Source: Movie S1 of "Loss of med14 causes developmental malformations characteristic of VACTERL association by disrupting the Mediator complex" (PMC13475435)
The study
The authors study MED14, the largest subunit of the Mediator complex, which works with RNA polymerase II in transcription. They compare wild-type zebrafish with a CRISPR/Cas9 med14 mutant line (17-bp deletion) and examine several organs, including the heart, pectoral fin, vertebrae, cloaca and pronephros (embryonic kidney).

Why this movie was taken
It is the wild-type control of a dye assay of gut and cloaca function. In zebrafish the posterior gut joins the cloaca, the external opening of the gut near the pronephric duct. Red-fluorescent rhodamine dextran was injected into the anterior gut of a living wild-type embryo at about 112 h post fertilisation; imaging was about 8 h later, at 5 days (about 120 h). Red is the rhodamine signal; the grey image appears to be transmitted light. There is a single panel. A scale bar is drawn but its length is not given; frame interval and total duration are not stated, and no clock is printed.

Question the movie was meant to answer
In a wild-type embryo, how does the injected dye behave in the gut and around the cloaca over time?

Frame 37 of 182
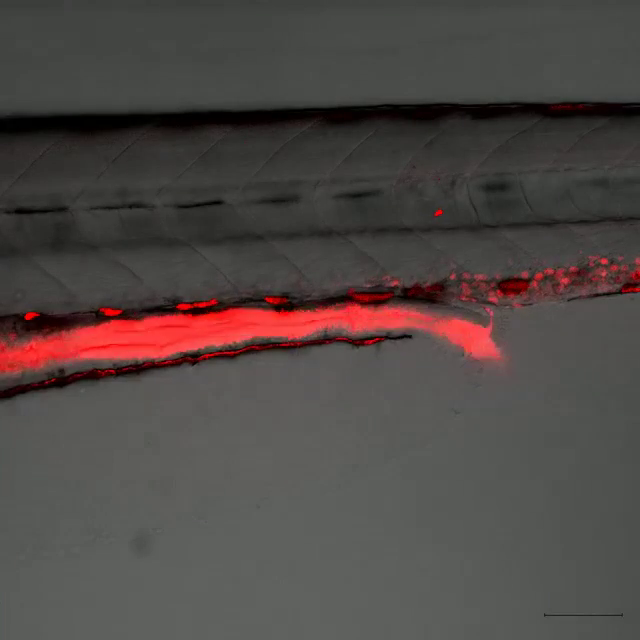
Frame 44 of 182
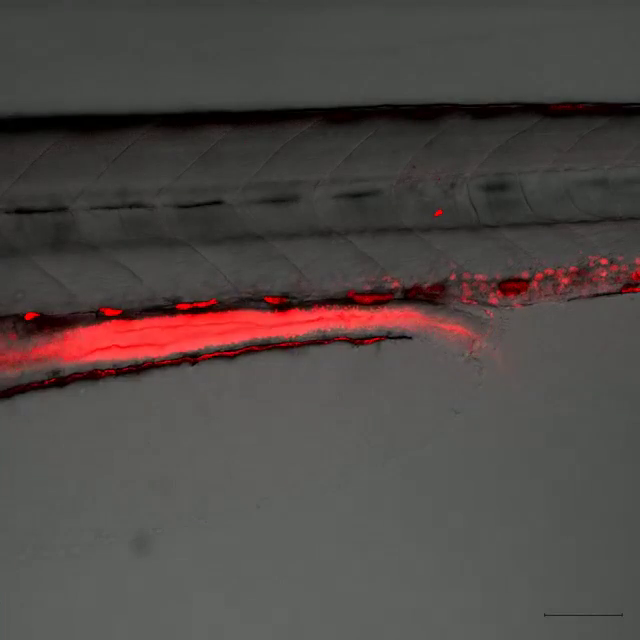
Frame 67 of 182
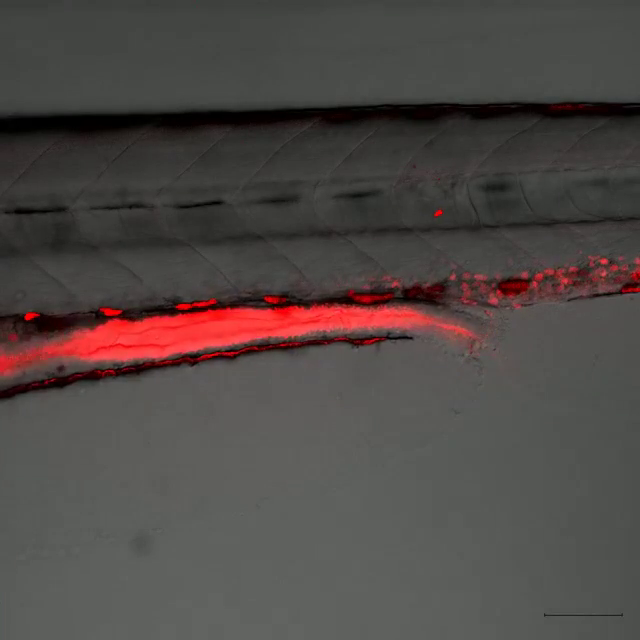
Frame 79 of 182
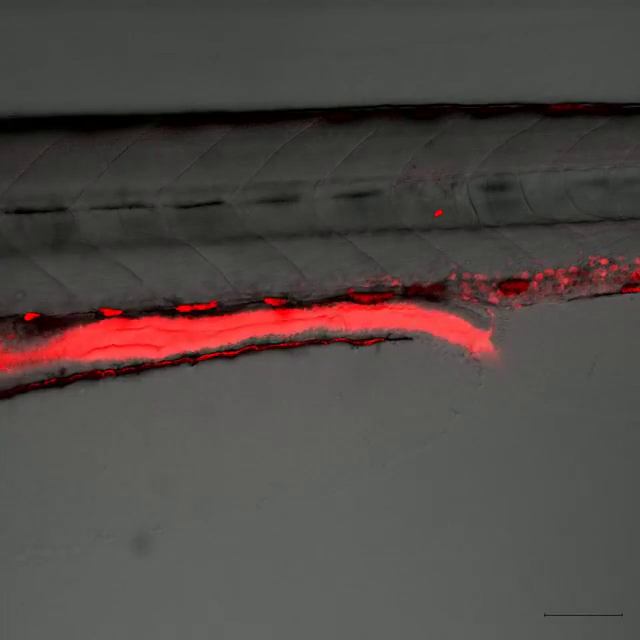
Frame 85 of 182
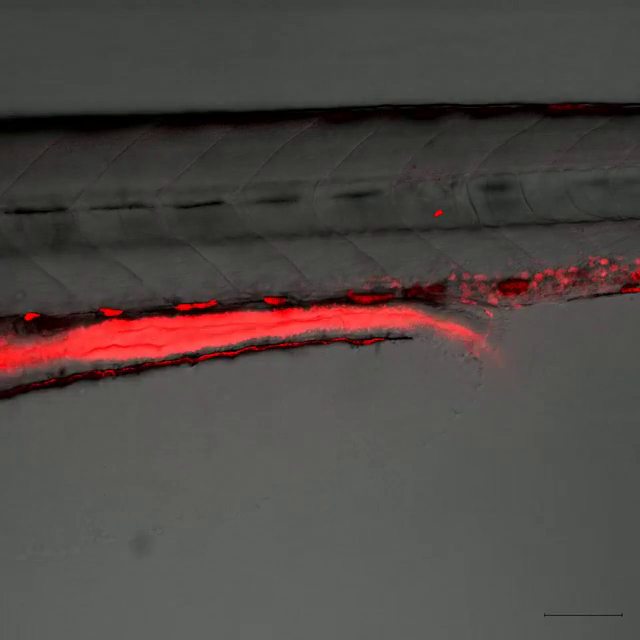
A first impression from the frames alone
Dye repeatedly enters a hooked recess behind the vent, possibly brief reflux into the pronephric duct end. Seen: a sharp line rises from the flared vent at 37, 79, 100, 119 and 153-156. At 100 its upper end hooks forward, toward pale arcs running dorsal to the terminal gut. It is nearly absent at 150-152 although the terminal gut is already full, then fills at 153 as the mass pushes farther out. It outlasts the flare (104, 127, 158) and is almost gone by 176-182. Known: gut and pronephros open together at the cloaca, with urine flowing outward. Inference: expelled gut contents may reflux a short way into the duct end and be flushed by urine. The filling threshold and limited reach would suit a valve-like junction or opposing flow. A surface groove remains possible.

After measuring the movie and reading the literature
Expelled gut dye may back into kidney duct
In one normal zebrafish larva, all six large pulses of dyed gut contents leaving the vent also lit a fine hooked channel, placed and shaped like the last stretch of the embryonic kidney duct, but a second fish that expelled dye did not show it and the channel's identity is untested.

The decisive tests are missing: there is no duct reporter, depth stack, clock or altered urine flow. The only other fish that expels dye, a rescued mutant, shows a short prong at the vent lip and no hook. So this is 1 of 2 expelling fish, and what follows concerns one wild-type larva.

In a 5-day zebrafish the gut and embryonic kidney ducts open together at the cloaca, urine leaving just behind the gut. Here the gut is full of red dextran and the fish expels it in pulses. The first reader saw a hooked line behind the vent and suggested reflux into the duct.

The line is real. It is a 4-pixel ridge rising from the flared vent and bending forward beneath the tail tissue. It lights at 6 of 6 large flares, with contrast 47-88 against 6.9 ± 1.7 beforehand. It follows dye outside the vent (r = 0.945, zero lag) more closely than dye in the terminal gut (r = 0.68). At 150-152 the gut is at ceiling and the hook does not fill; at 153 the flare grows and it does. Tissue 10 pixels behind stays flat.

Some details go against the first reader or against reflux. Entry starts at 33, not 37. There is no clean threshold: flares of equal size filled the hook at 33 and 79 but added nothing at 94. Clearing is mixed. The tip falls to half before the flare in 4 of 6 pulses and ties in 2, but the bend is slower than the flare in 3 of 6, and a spot inside the bend stays lit to the end. Flushing by urine is thus only weakly supported, and a valve is untested.

Identity rests on form. The paper's wild-type drawing at 120 hpf has a second tube dorsal to the gut, curving down behind it to the outlet. Its aPKC stain at 72 hpf has a near-vertical lumen rising from the shared opening and bending forward at its top, like the hook. I infer the terminal pronephric duct, at about 60%. A surface cleft is the main rival, at about 25%.

Figure 1F contains the hook without comment; the text reports only excretion. The nearest paper opened shows separate urinary and anal outlets in adults; another shows cloacal dye excretion in larvae. Neither describes gut-to-duct entry in the passages read. What would be new is spontaneous filling of a duct-like channel by expelled gut dye, seen in one fish.

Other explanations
1. Surface cleft between anal papilla and tail fin fold filling with expelled dye (about 25%). For: the line opens outward, the residue near the bend could be retention in a fold, the rescued fish shows only a lip prong. Against: narrow line bending forward into the body above the gut wall, match to the aPKC lumen, and tip, mid-shaft and base clear before the bath in all six flares.
2. Blind cloacal recess that is not the duct (about 11%). For: the residual spot lies where a ring-like feature was visible before dye arrived, and the dye stops at the bend. Against: the rest empties quickly.
3. Urine outflow carrying dextran that reached the blood (about 3%). For: red cells in the tail vein region could be circulating dye or autofluorescence. Against: no hook in frames 1-32; entry follows flares at zero lag.
4. Glare, compression or drift (about 1%). Against: flat control region, 4 px ridge, stable position, and no filling with a saturated gut at 150-152.

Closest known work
Nearest opened: PMC10387350 (passages). Adult zebrafish expel urine through a urethral orifice separate from and posterior to the anal canal; dextran injected retrogradely into the anal canal outlines the anorectum. Same: two-channel dye anatomy with the urinary outlet behind the gut. Differs: adult, separate openings, no gut-to-duct entry in the passages read. Left as new: spontaneous filling of a duct-like channel by expelled gut dye in a larva (one fish).
PMC7426641 (passages): 5 dpf larvae; pronephros and gut fuse and open at the cloaca between 4 and 5 dpf, and red dye is excreted. Same stage and assay type; scores excretion only, reflux as a human analogy.
PMC8858672 (passages): larval renal clearance, possible local reabsorption of excreted dye near the cloaca; no gut-to-duct entry in the passages read.
PMC8866718 (abstract opening only): urine refluxing from cloaca into ceca in chickens, the opposite direction.
PMC4144310 (abstract opening only): experimenter-driven retrograde filling of fish urinary tracts.

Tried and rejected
- Glare from gut or flare: rejected.
- Drift or focus change: at most 0.4 px from frame 11.
- Strict filling threshold: not upheld; flares of 80-81 gave gains of 18, 15 and -1.
- Upstream-first clearing along the whole channel: not upheld; tip early, but bend slower than the flare in 3 of 6, and a residual spot.
- Base-to-tip filling delay: not resolved.
- Dye farther forward along the duct: none measurable beyond about x 480; the traced path beyond that wandered and was not used.
- Single-exponential decay constants: the shaft box included part of the residue, so the smaller boxes of checks were preferred.
- Conversion to microns: bar unlabelled.
- Repeat in the rescued fish: no full hook.
- Ten searches found no spontaneous gut-to-pronephric-duct reflux; open titles and abstracts only.

